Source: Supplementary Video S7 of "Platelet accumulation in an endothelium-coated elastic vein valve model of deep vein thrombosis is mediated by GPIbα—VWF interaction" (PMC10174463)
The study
The authors build a microfluidic vein-on-a-chip, a PDMS channel with a valve of two flexible PEGDA leaflets, lined with human umbilical vein endothelial cells (HUVECs). They perfuse it with human blood in a pulsatile, vein-like flow (0 to 120 mbar at 1 Hz against constant backflow, 37°C) to study platelet behaviour at the valve.

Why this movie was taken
It is one of a series comparing platelet treatments. Here washed human platelets were treated for 5 min with thrombin (0.1 U/ml, an activator) plus OS-1 peptide (12 µM), which inhibits the interaction of platelet GPIbα with the VWF A1 domain. They were then labelled with Calcein Red-Orange, returned to citrated whole blood and perfused through a symmetrical valve (both leaflets flexible, not equally). Bright signal in the single greyscale panel is labelled platelets. The authors score the leaflet tips with their luminal side, and the tips with their sinus side. Perfusion is stated as 5 min; the printed clock runs from 00:00 to 02:40 min in the usable frames. Scale bar 100 µm.

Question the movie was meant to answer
Do thrombin-treated platelets deposit on the valve leaflets when OS-1 is present, and if so where and when?

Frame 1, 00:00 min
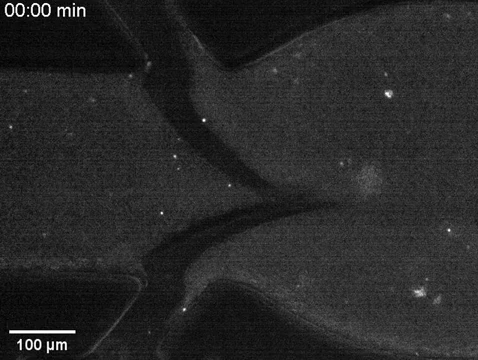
This is a model venous valve: two flexible PEGDA leaflets, lined with HUVECs, reach downstream from the channel walls, with a sinus pocket behind each. Forward pulses should push the leaflets apart, and backflow should bring them together, while blood recirculates more slowly in the sinuses. Here the gel leaflets show as dark bands because they exclude labelled blood. Their tips converge with no clear gap, so the valve looks closed or nearly so.

Only the treated platelets carry Calcein. Thrombin signals through PAR receptors, driving granule release and activation of integrin αIIbβ3, which lets platelets bind fibrinogen and one another. OS-1 blocks GPIbα from gripping the VWF A1 domain, the tether that normally catches platelets under flow. The experiment asks whether activated platelets can still settle on the leaflets without that tether; citrate, by lowering calcium, probably restrains clotting too.

At this point the leaflet tips carry no distinct deposit on either side. Platelets appear as scattered points, a few along the leaflet edges, and compact clusters roughly 10–15 µm across in the sinus region suggest some have already aggregated. A hazy patch just beyond the tips may be an out-of-focus aggregate. One frame cannot show which of these are attached and which are drifting.

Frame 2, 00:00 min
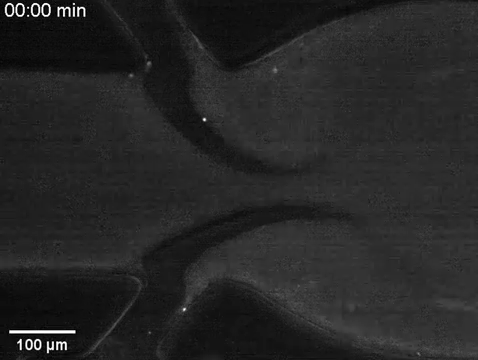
The valve opens: a forward pulse has raised the pressure upstream and bent both leaflets toward their sinuses, leaving a gap of roughly 45 µm between their previously converging tips. The clock has not advanced, so most of the opening is completed between two successive frames. The upper leaflet swings further than the lower, so it is probably the more compliant of the two.

Opening also helps separate attached from drifting platelets. The free points upstream and the compact sinus clusters have gone, as has the hazy patch beyond the tips, so these were probably suspended and swept on, or are now moving too fast to resolve; faint streaks in the lower sinus suggest fast-moving platelets. A few points hold their places: one midway along the upper leaflet's sinus face and others at the leaflet bases are probably attached, though their identity as platelets is not certain. A point near the upper sinus wall also holds, but two frames cannot tell attachment from slow sinus blood. Both tips remain free of visible deposit.

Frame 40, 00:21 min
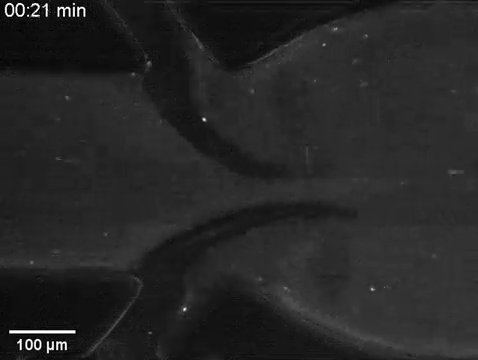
The activated platelets circulate past the valve as single cells and as aggregates without building a deposit: at 21 s both leaflet tips remain clear on their luminal and sinus sides. The valve has cycled repeatedly, narrowing at about 9, 15 and 20 s on the clock, and is now reopening. That is one cycle per 5.4 s of clock against the stated 1 Hz, so either the clock overstates elapsed time between neighbouring frames or the pump ran slower; valve cycles are the safer measure of duration.

Each slow phase makes the suspended platelets resolvable. An aggregate roughly 50 µm across waited upstream at 15 s, and another lay close to the upper leaflet's luminal face at 20 s; both were gone once the valve reopened, so closeness to the leaflet did not secure them.

The sinuses recirculate slowly. One faint platelet near the upper sinus wall creeps about 48 µm toward the leaflet over the interval, and platelets along the lower sinus wall move tens of micrometres toward the leaflet base within a cycle. Such recirculation gives platelets time near the wall, yet no captures are evident, consistent with OS-1 blocking tethering, although this movie alone cannot prove it. The points on the upper leaflet and at the leaflet bases stay fixed without growing.

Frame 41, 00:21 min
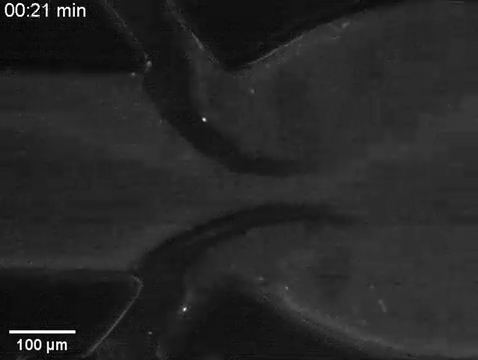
The forward stream has sped up within the same pulse cycle and carries the free platelets too fast to resolve. Upstream of the valve and beyond the tips, individual platelets have given way to smooth signal banded along the flow. The leaflets barely move, so the valve was already open as the flow rose. The sinuses probably follow more slowly: the lower one still shows a short oblique streak, about 15 µm long, and faint streaks lie along the upper sinus wall.

The faster flow leaves some points in place. The bright ones on the upper leaflet's sinus face and at the lower leaflet's base are probably attached. A fainter one by the lower sinus wall could be attached or sheltered in slow blood, while the one deep in the upper sinus has been creeping toward the leaflet and is therefore carried by slow recirculation. Both sinuses also hold a faint dim core behind the leaflet tips, an early hint of eddies whose centres exchange slowly. Both tips remain free of visible deposit.

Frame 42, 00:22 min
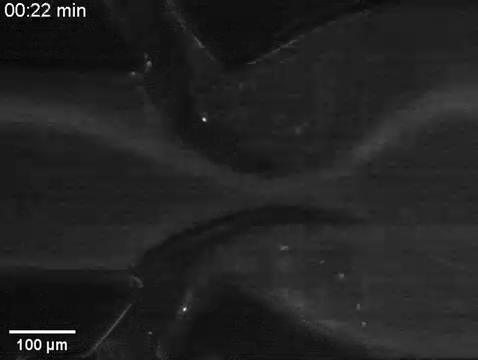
The valve is seen at a new moment, after an unrecorded pause: nearly every sinus platelet has changed place at once and the blood is dimmer, although the clock advances only about half a second. In this state a dense train of labelled platelets, or a large aggregate smeared by its own speed, passes through the open valve without visibly leaving anything behind. It draws one diffuse band, roughly 30 µm wide, that narrows through the gap beside the upper leaflet's luminal face and then bends outward toward the upper side of the channel. Its smooth course suggests laminar flow, with this stream skirting the upper sinus rather than entering it. The band is a path through moving blood, not a deposit, though its glow partly hides the upper tip, so small adhesions there cannot be excluded.

The sinuses remain much slower: several compact or briefly streaked platelets are resolved in the lower one. The fainter points by the lower sinus wall and deep in the upper sinus are gone, and the pause hides how they left. The bright points on the upper leaflet's sinus face and at the lower leaflet's base have survived it, which strengthens the case that they are attached. The lower tip remains clear.

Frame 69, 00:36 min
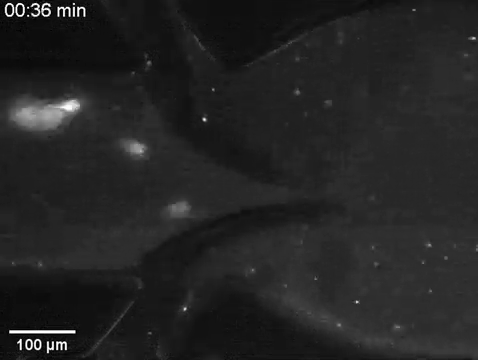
The platelets have plainly aggregated with one another, yet not on the valve. At 36 s, during slow flow with the leaflet tips drawn close together, several aggregates sit upstream: one about 100 µm long and two of roughly 40 µm. Smaller aggregates appeared beyond the valve at 31 s and were gone by 33 s, so this material is in transit. The closest test of capture came at 26 s, when an aggregate roughly 70 µm long and 25 µm thick paused inside the narrowed gap, close to or touching both leaflets near their tips. It was gone as soon as the valve reopened, leaving nothing evident. OS-1 leaves αIIbβ3 free to bind fibrinogen, which probably bridges thrombin-activated platelets despite the GPIbα block. They may have clumped before perfusion or upstream.

The diffuse band I read as one passage at 22 s fades and recurs during fast flow, and the largest aggregate lies on its upstream path, so aggregates repeatedly smeared along that stream are a likely source.

In the lower sinus, one platelet or small clump creeps about 40 µm along the wall toward the leaflet base over some two and a half valve cycles, supporting slow recirculation. Both fixed points persist without growing, and neither tip shows a distinct deposit.

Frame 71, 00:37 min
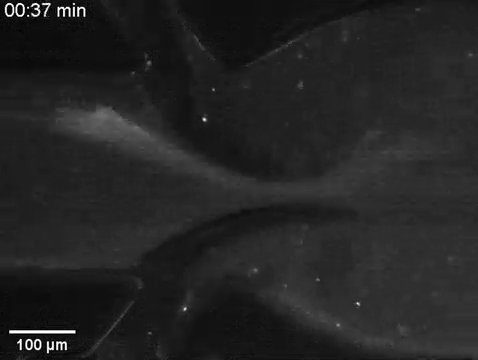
The next forward pulse reopens the valve and drives the platelet aggregates through it. They were nearly stationary upstream while flow was slow; now the tips stand roughly 35 µm apart, and the compact aggregates have given way to one diffuse band. It begins near the largest aggregate's resting place, hugs the upper leaflet's luminal face and fans toward the upper side beyond the tips. Its bright upstream end fits an aggregate accelerating from near rest during one exposure. This strengthens the aggregate explanation for the 22 s band over a train of single platelets.

Their release shows the aggregates were not firmly anchored upstream. The largest exceeds the gap in length, so it probably passes lengthwise or deforms, brushing close to the upper leaflet. The lower tip stays clear, but the glow could hide small adhesions on the upper tip.

Several platelets deep in the lower sinus shift only a few micrometres, while many farther downstream disappear, so the pocket is sheltered from the jet. The fixed points persist without growth.

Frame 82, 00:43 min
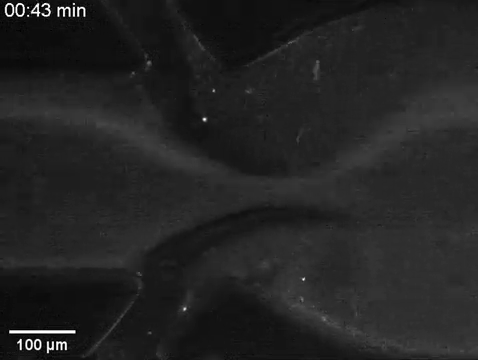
The blood is delivering platelet aggregates in repeated batches, and they still pass through the valve without lodging. The band faded at 38 s, was strong again by 39 s and persisted to 41 s. At 42 s, slow flow nearly closed the valve and resolved new aggregates upstream, the brightest about 30 µm across. They occupied the same upper side of the channel, and by 43 s a reopened gap of roughly 45 µm carried a faint band along that route. Most are probably fresh arrivals, though backflow could return some. With the glow gone at 42 s, the upper tip showed no distinct deposit, so the passage at 37 s left nothing evident there.

The sinuses respond unequally. One platelet in the lower sinus shifts only about 12 µm toward the leaflet from 41 to 43 s, across closure and reopening. The upper sinus shows streaks up to 30 µm long across the channel axis, so its recirculation is faster, perhaps driven by its more mobile leaflet. The fixed points have not grown.

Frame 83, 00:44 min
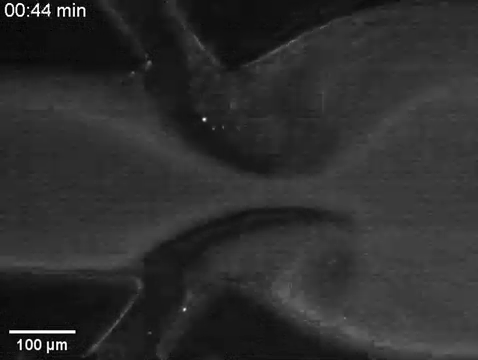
The valve is again seen after an unrecorded pause, and recirculation in the lower sinus now stands out as a vortex: blood is bright along the sinus wall and around a dimmer core roughly 60 µm across, just behind the lower leaflet's tip. A fainter core was already there earlier, so the eddy is not new, only clearer. The forward jet probably drives it, renewing blood around its rim faster than at its centre. Red cells concentrated in the core could also dim it, and a single frame does not give the direction of rotation.

Lumen and channel walls brighten together across the pause, the leaflets less so. An imaging change could account for at least part of this, so it does not show that the blood carries more labelled platelets. The aggregate stream still runs beside the upper leaflet.

During the pause the upper leaflet's sinus face gained two or three small particles within about 45 µm tipward of the bright fixed point, attached or merely close. The wall glow in the lower sinus is diffuse, fitting passing blood better than a deposit. The bright points on the upper leaflet's sinus face and at the lower base persist unchanged, and with the gap still about 45–50 µm, neither tip shows a distinct deposit.

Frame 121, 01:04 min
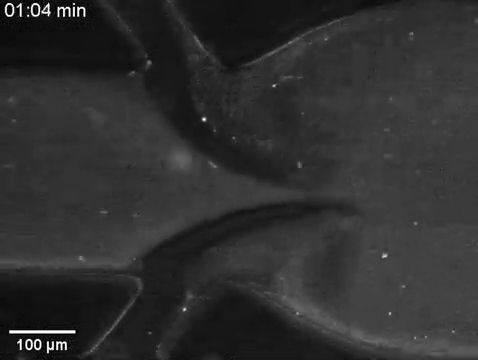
The activated platelets still build no distinct deposit at either leaflet tip by 64 s, though they linger close to the leaflets. At 59 s, during slow flow, several aggregates paused together: one about 55 µm long lay close along the upper leaflet's luminal face near its tip, and one roughly 25 µm across close to the lower leaflet's luminal face. Both were gone on reopening, about half a second of clock later. Slow flow now lets the tips approach to about 20 µm again, and a hazy aggregate roughly 35 µm across lies upstream near the upper leaflet. The aggregate band strengthened around 54 s and faded by 61 s, again indicating intermittent delivery.

Two small particles tipward of the fixed bright point behave differently over nearly four valve cycles. The nearer one stays within about 5 µm, which favours attachment. The farther one creeps about 21 µm along the sinus face toward the tip; its steady advance fits slow near-wall recirculation or weak, transient adhesion, not firm capture. New points on the luminal face and near the tip's sinus side may simply be passing.

The lower sinus keeps its dim core through the interval, closures included, so this is a lasting vortex with slow exchange at its centre, not a brief effect of one pulse. Both bright fixed points remain without growing.

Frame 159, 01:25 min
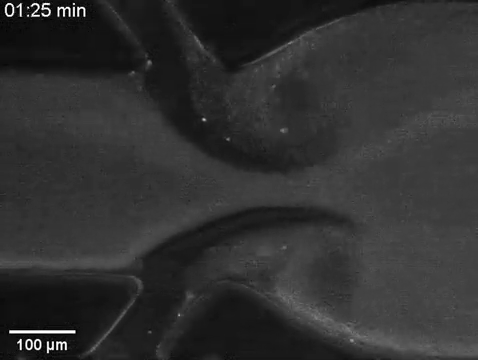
A large platelet aggregate has again tested the leaflet tips and failed to hold. At 75–76 s, as the valve narrowed, one about 70 µm long filled the gap close to or touching both leaflets, and it was gone at the next reopening. Both tips stay free of distinct deposit, and the aggregate stream seen at 68 s has faded.

Another unrecorded pause fell at about 66 s. Across it the two small particles near the upper leaflet's fixed point were lost from their places, and the bright point at the lower leaflet's base gave way to a dimmer one about 12 µm away, so it either slipped or was replaced. Since then one small particle on the upper leaflet's sinus face, about 45 µm tipward of the bright fixed point, has kept within roughly 5 µm from 66 to 85 s, over more than three valve cycles. It has probably been retained, and it recruits no visible aggregate. OS-1 leaves integrins free, so slow sinus flow might allow such contact without GPIbα, but this is a guess.

The upper sinus shows a dim core roughly 60 µm across, clearer than before. A bright clump on its upstream side moves about 50 µm toward the leaflet between 66 and 70 s, within one valve cycle, the direction expected of a jet-driven eddy.

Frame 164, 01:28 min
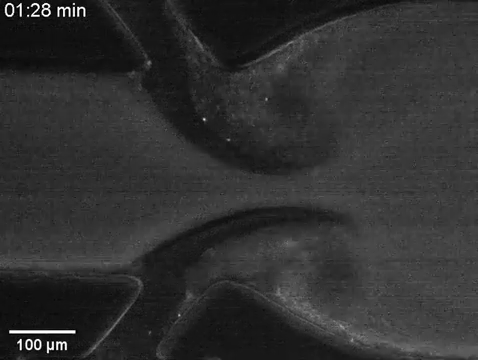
The valve completes another near-closure and reopening, and the platelet aggregates again only pause. As flow slows at 86 s the tips approach to about 25 µm, and compact aggregates become resolvable, one upstream and one about 30 µm across beyond the valve. Both drift only about 20 µm downstream before the next pulse. By 88 s the gap is back to about 50 µm, the aggregates are out of sight and the diffuse stream has faded, so this batch has largely cleared.

One bright platelet or small clump lingers close to the lower leaflet's sinus face near its tip for about a second during slow flow, then disappears as flow returns. Its loss suggests slow blood allowed contact or close approach without firm adhesion.

Both points on the upper leaflet's sinus face hold through the cycle, supporting attachment of the newer one. They hardly move while the tip swings, so they probably sit on its stiffer proximal part. Neither recruits more platelets, and neither tip carries a distinct deposit.

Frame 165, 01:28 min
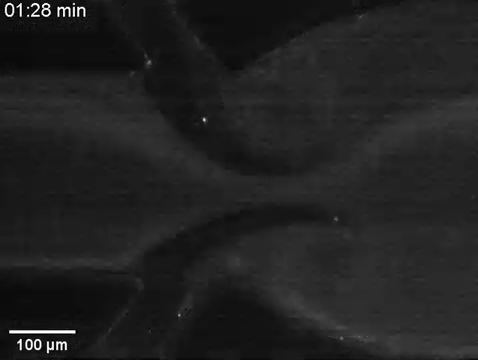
One small platelet or clump is now held at the lower leaflet's tip, the first candidate for tip capture in this movie. It is roughly 8 µm across and stays compact while the main stream is smeared by fast flow, so it is either held or slowed near the leaflet surface. It lies against the tip, toward its sinus side, but one frame cannot separate adhesion from passage. Its arrival was not recorded: blood, walls and sinuses are all dimmer and the sinus platelets have changed place together within the same clock second, so an unseen pause separates this frame from the one before.

The same pause has brought a small point to the lower sinus wall and lost the newer point from the upper leaflet's sinus face. That particle had held through several cycles, so it probably detached, but the dimming could hide a faint remnant and the moment of loss is unknown.

The aggregate stream also returns: its diffuse band enters along the upper side, passes through a gap of about 45 µm and bends upward beyond the tips, again leaving no evident deposit. The original bright point on the upper leaflet and the lower-base point persist without growing.

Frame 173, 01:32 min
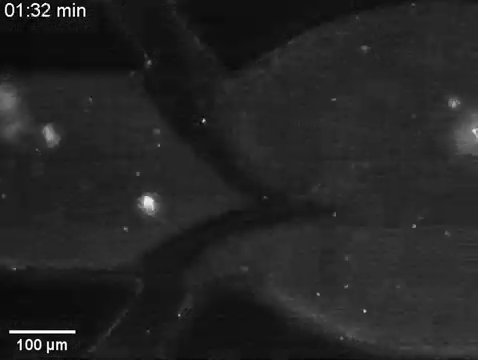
The lower leaflet's tip has now held one small platelet or clump for about 4 s, making it the best evidence of tip capture so far. It stayed in place while fast flow smeared the main stream. As the valve closed at 92 s, it shifted about 6 µm with the leaflet, as an attached body should. It sits at the tip's sinus edge and recruits no visible partners. OS-1 leaves integrins free, so they may support this contact without GPIbα, but that is a guess.

The aggregate stream faded by 91 s; slowing flow then resolved a new batch, including a bright one about 30 µm across upstream and a larger hazy one beyond the valve. Within the same clock second these drift back upstream by roughly 15–25 µm, while lower-sinus platelets barely move. Backflow therefore reaches the main channel, perhaps leaking between the leaflets outside the focal plane or pushing the closing leaflets upstream. Even paused beside a nearly closed valve, the aggregates do not visibly attach.

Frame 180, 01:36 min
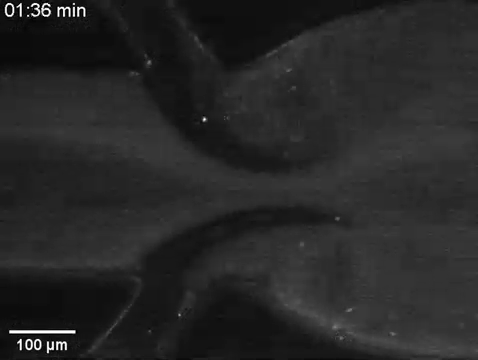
The next pulse launches the paused platelet aggregates through the valve, and the lower leaflet's tip keeps its small adherent particle. At 93 s the brightest aggregate appears both at its resting place and as a streak reaching through the still narrow gap. This caught acceleration within one exposure directly ties the diffuse band to a moving aggregate. The band is strong along the upper leaflet once the valve opens, gone by 95 s and faintly back at 96 s, so another load is arriving and nothing evident has lodged.

The tip particle has now stayed from 88 to 96 s on the clock, through a closure and reopening, moving about 7 µm with the leaflet, without visible growth. It now overlies the leaflet's thin end, so my sinus-side assignment is less certain.

The dim sinus cores are fainter than before the last pause but still there. The lower one persists near closure, when the jet stops, so its depleted centre outlasts a pulse. One point on the lower sinus wall stays within a micrometre or two of its place from 88 to 96 s, which favours adhesion over near-stagnant blood.

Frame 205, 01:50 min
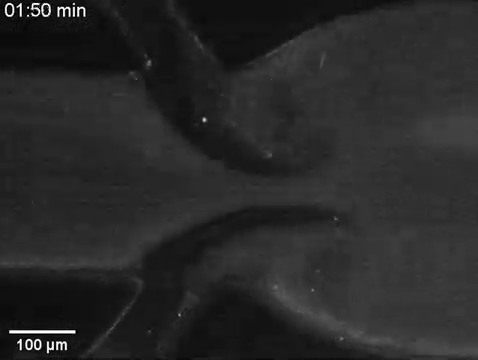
The lower leaflet's tip has now kept its small adherent particle from 88 to 110 s on the clock, through three more near-closures at 98, 103 and 108 s, so adhesion is secure. Large platelet aggregates pass close by without joining it: at 98 s an elongated one, about 100 µm long, sat nearly still just beyond the valve and was swept on, and new material waited upstream at 108 s. A hazy companion lay against the particle's sinus side at 108 s, but it had all but gone by 110 s. Mutual platelet binding therefore coexists with sparse leaflet capture, as expected if GPIbα tethering is blocked but integrins stay free.

A second candidate appears at 106 s on the upper leaflet's sinus face, toward its tip. It swings with the leaflet through closure and back, and slides some 20–25 µm tipward along the surface by 110 s. This looks like a platelet rolling on, or weakly held by, the leaflet; one valve cycle is too short to call it attached. One point on the lower sinus wall has held throughout, favouring adhesion.

The lower sinus core stays visible during the near-closures, again showing that the depleted centre outlasts a pulse.

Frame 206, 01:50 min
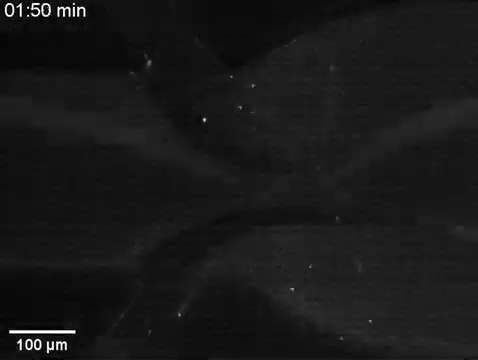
The platelet aggregate stream returns through the open valve, again without visibly leaving material on either leaflet. Its diffuse band follows the familiar route beside the upper leaflet and fans toward the upper side beyond the tips, as expected of smeared aggregates carried by a fast jet. An unrecorded pause precedes this frame: almost every sinus platelet has been exchanged and the whole field is dimmer, though the clock stays at 1:50.

The pause makes a useful test of which particles are truly held. The lower leaflet's tip keeps its particle within about 3 µm of its previous place and without visible partners; one lower-wall point, the original upper-leaflet point and the lower-base point also survive, none of them growing. The candidate near the upper leaflet's tip on its sinus face does not. It was already sliding, so it was probably weakly held, but a faint particle could be hidden in the dimmer field.

For the same reason the sinus cores' fading need not mean that the vortices stopped. A curved streak roughly 25 µm long in the lower sinus fits continued recirculation.

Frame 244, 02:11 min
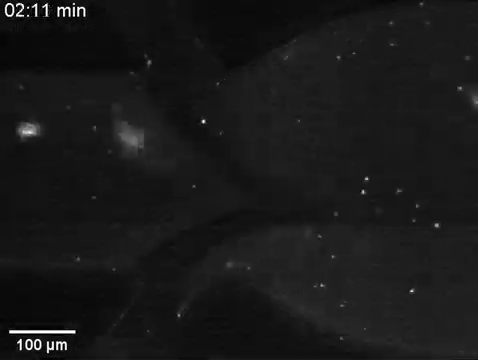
The activated platelets keep passing the valve as aggregates, and capture remains confined to sparse, small particles. At 113 s one diffuse streak with both ends visible runs roughly 500 µm through the open gap, probably one aggregate's journey within a single exposure; an aggregate about 60 µm across then rested just beyond the tips through the closed phase and was swept away. During that same closure a bright platelet or small clump lingered about 20 µm from the lower tip's particle on the sinus side, but left with the next jet.

Slow flow at 120 s let an aggregate about 50 µm across pause close to the upper leaflet's luminal face near its tip. It was gone about a second later, so even lingering contact or near-contact did not secure it. Now, at near-closure, two more wait upstream, one hazy and one about 35 µm across.

The lower tip's particle is still there 43 s of clock after it was first seen, moving some 7 µm with the leaflet without growing. One lower-wall point also holds, favouring adhesion. Deep in the upper sinus, a particle creeps about 22 µm toward the leaflet over nearly four valve cycles, showing how slowly that recess exchanges. A small hazy clump in the lower sinus, near the leaflet's root, is too recent to call attached.

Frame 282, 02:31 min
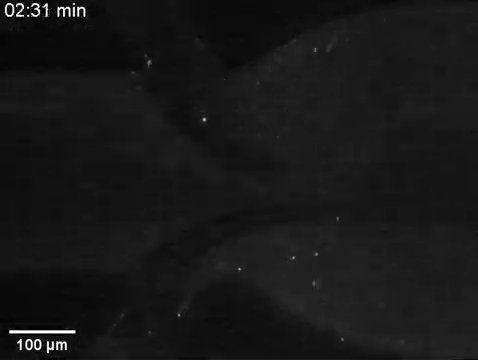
The lower leaflet's tip still holds its adherent particle 63 s of clock after it was first seen, through repeated pulses and one more unrecorded pause at about 132 s, yet it recruits no visible partners. If this is a thrombin-activated platelet, its free integrins are not nucleating a thrombus here; OS-1, flow and citrate could each contribute.

Platelet aggregates continue to transit. The upstream pair were swept away within about a second of the valve reopening, and more paused on both sides of the valve during slow flow at 148 s. At 151 s the gap is about 50 µm, that batch is out of sight, and the upper tip has no distinct deposit.

The lower sinus shows short-lived near-wall contact. The hazy clump near the leaflet's root was gone after the pause, so it was not lastingly held. One wall point near the root barely moved for more than a valve cycle, from 132 to 141 s, then lifted off the wall and drifted away. Only the farther wall point held throughout. Platelets under the leaflet move tipward while one farther into the sinus moves the other way, which directly shows the eddy turning.

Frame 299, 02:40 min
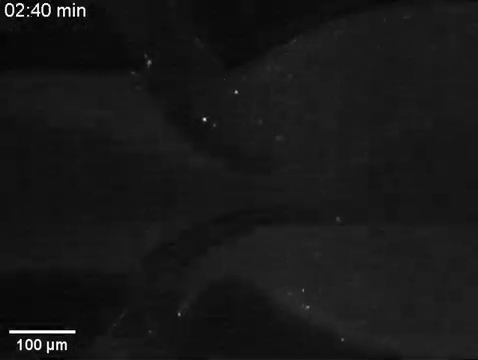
The upper leaflet holds a small, possibly attached platelet on its sinus face, while aggregates still leave no distinct deposit at either tip. It lies about 16 µm tipward of the original bright point. Its arrival was not seen: it is already in place at 154 s, when recording resumes after another pause, and it stays to 160 s, about one valve cycle, shifting slightly with the leaflet at near-closure. That is weak evidence of capture, since particles that held longer on this same stretch of leaflet were later lost.

Upper-sinus recirculation could have delivered it. One particle creeps roughly 25 µm toward the leaflet over the same cycle, and another moves tipward beside it, as expected of an eddy driven by the jet.

During slow flow, an aggregate about 50 µm across paused near the upper leaflet's luminal face at 153 s, and a smaller one near the lower leaflet's at 159 s. Each was gone about a second later.

The lower tip's particle is still there 72 s of clock after it was first seen, without growing. By 160 s, capture remains sparse: thrombin-activated platelets aggregate but rarely settle, consistent with blocked GPIbα tethering, though a matched OS-1-free comparison is needed.

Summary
Two flexible, endothelium-lined leaflets open with each forward pulse to a gap of about 45–50 µm, and narrow as flow slows: to about 20–25 µm from 00:45 to 01:28, but to near contact at the start, at 00:42 and from 01:32 min. The forward jet passes between them and probably drives slower eddies in the sinuses, where dim cores appear from the first half minute. Labelled, thrombin-treated platelets travel singly and as aggregates. At 00:36 min, aggregates up to about 100 µm long paused upstream, and the next pulse swept them past the upper leaflet. At 00:26 and 01:15 min an aggregate about 70 µm long sat between the narrowed tips, then left on reopening. None visibly lodged.

Capture was sparse. A bright point on the upper leaflet's sinus face was present from 00:00 min and never grew. One small particle was at the lower tip from 01:28 to 02:40 min, moving with the leaflet. Several small particles held on the upper leaflet's sinus face for one to four valve cycles; all but the last, present from 02:34 min, were later lost.

The recording is not continuous. Platelet positions jump together every 41 frames (00:22, 00:44, 01:06, 01:28, 01:50, 02:12 and 02:34 min), and between jumps the valve cycles once per ten frames, 5.5 s of clock against a stated 1 Hz. The film is therefore probably short bursts of about 4 s with unrecorded pauses, so durations are clock values and arrivals at those times were not seen.

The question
With OS-1 present, thrombin-treated platelets deposit only rarely. The tips lack a distinct deposit through the recording before 01:28 min; from then the lower tip holds one small particle, in every later stretch. It first appeared toward the sinus side, but later its side was uncertain. No lasting deposit was evident on either luminal side, and no thrombus grew. One particle slid along the upper leaflet's sinus face near its tip from 01:46 to 01:50 min, then was gone.

The movie answers where clearly for this valve and focal plane; when is known only to the nearest pause, and glow and dimming may hide faint platelets. It answers OS-1's role only partly. The study's thrombin-only movie shows a deposit nearly 300 µm long between the leaflets, but on another valve and only from clock 04:56, so it is not matched in time with this one, which ends at 02:40.

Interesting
Aggregation without lodging. Aggregates form but pass or pause without attaching, even when caught between the tips (00:26, 01:15 min). Integrin αIIbβ3 may bind platelets together while blocked GPIbα limits wall capture; in other work over stimulated HUVECs, blocking the VWF A1 domain abolished VWF–platelet strings [PMC11797557]. The transit is clear; the mechanism is a guess, and clumps may predate perfusion. Image the suspension before perfusion, then add an αIIbβ3 blocker or omit OS-1.

A captured particle that does not seed a thrombus. The lower-tip particle gained no lasting partner in four recorded stretches; a hazy companion at 01:48 min soon left. Adhesion is near certain, platelet identity less so, and unlabelled native platelets could have joined unseen. OS-1, flow or citrate could each restrain growth. Stain all platelets with CD41, plus VWF and fibrin, and vary each factor.

Sinus cores that exchange slowly. Dim cores lie in the lower sinus from the first half minute, persist during near-closures, and are clearest between 00:44 and 01:28 min; the upper sinus has one less constantly. Platelet-poor, slowly renewed or red-cell-rich blood could explain them. I am fairly confident of recirculation, less of the cause. Track beads and labelled red cells, and measure washout after a dye pulse.

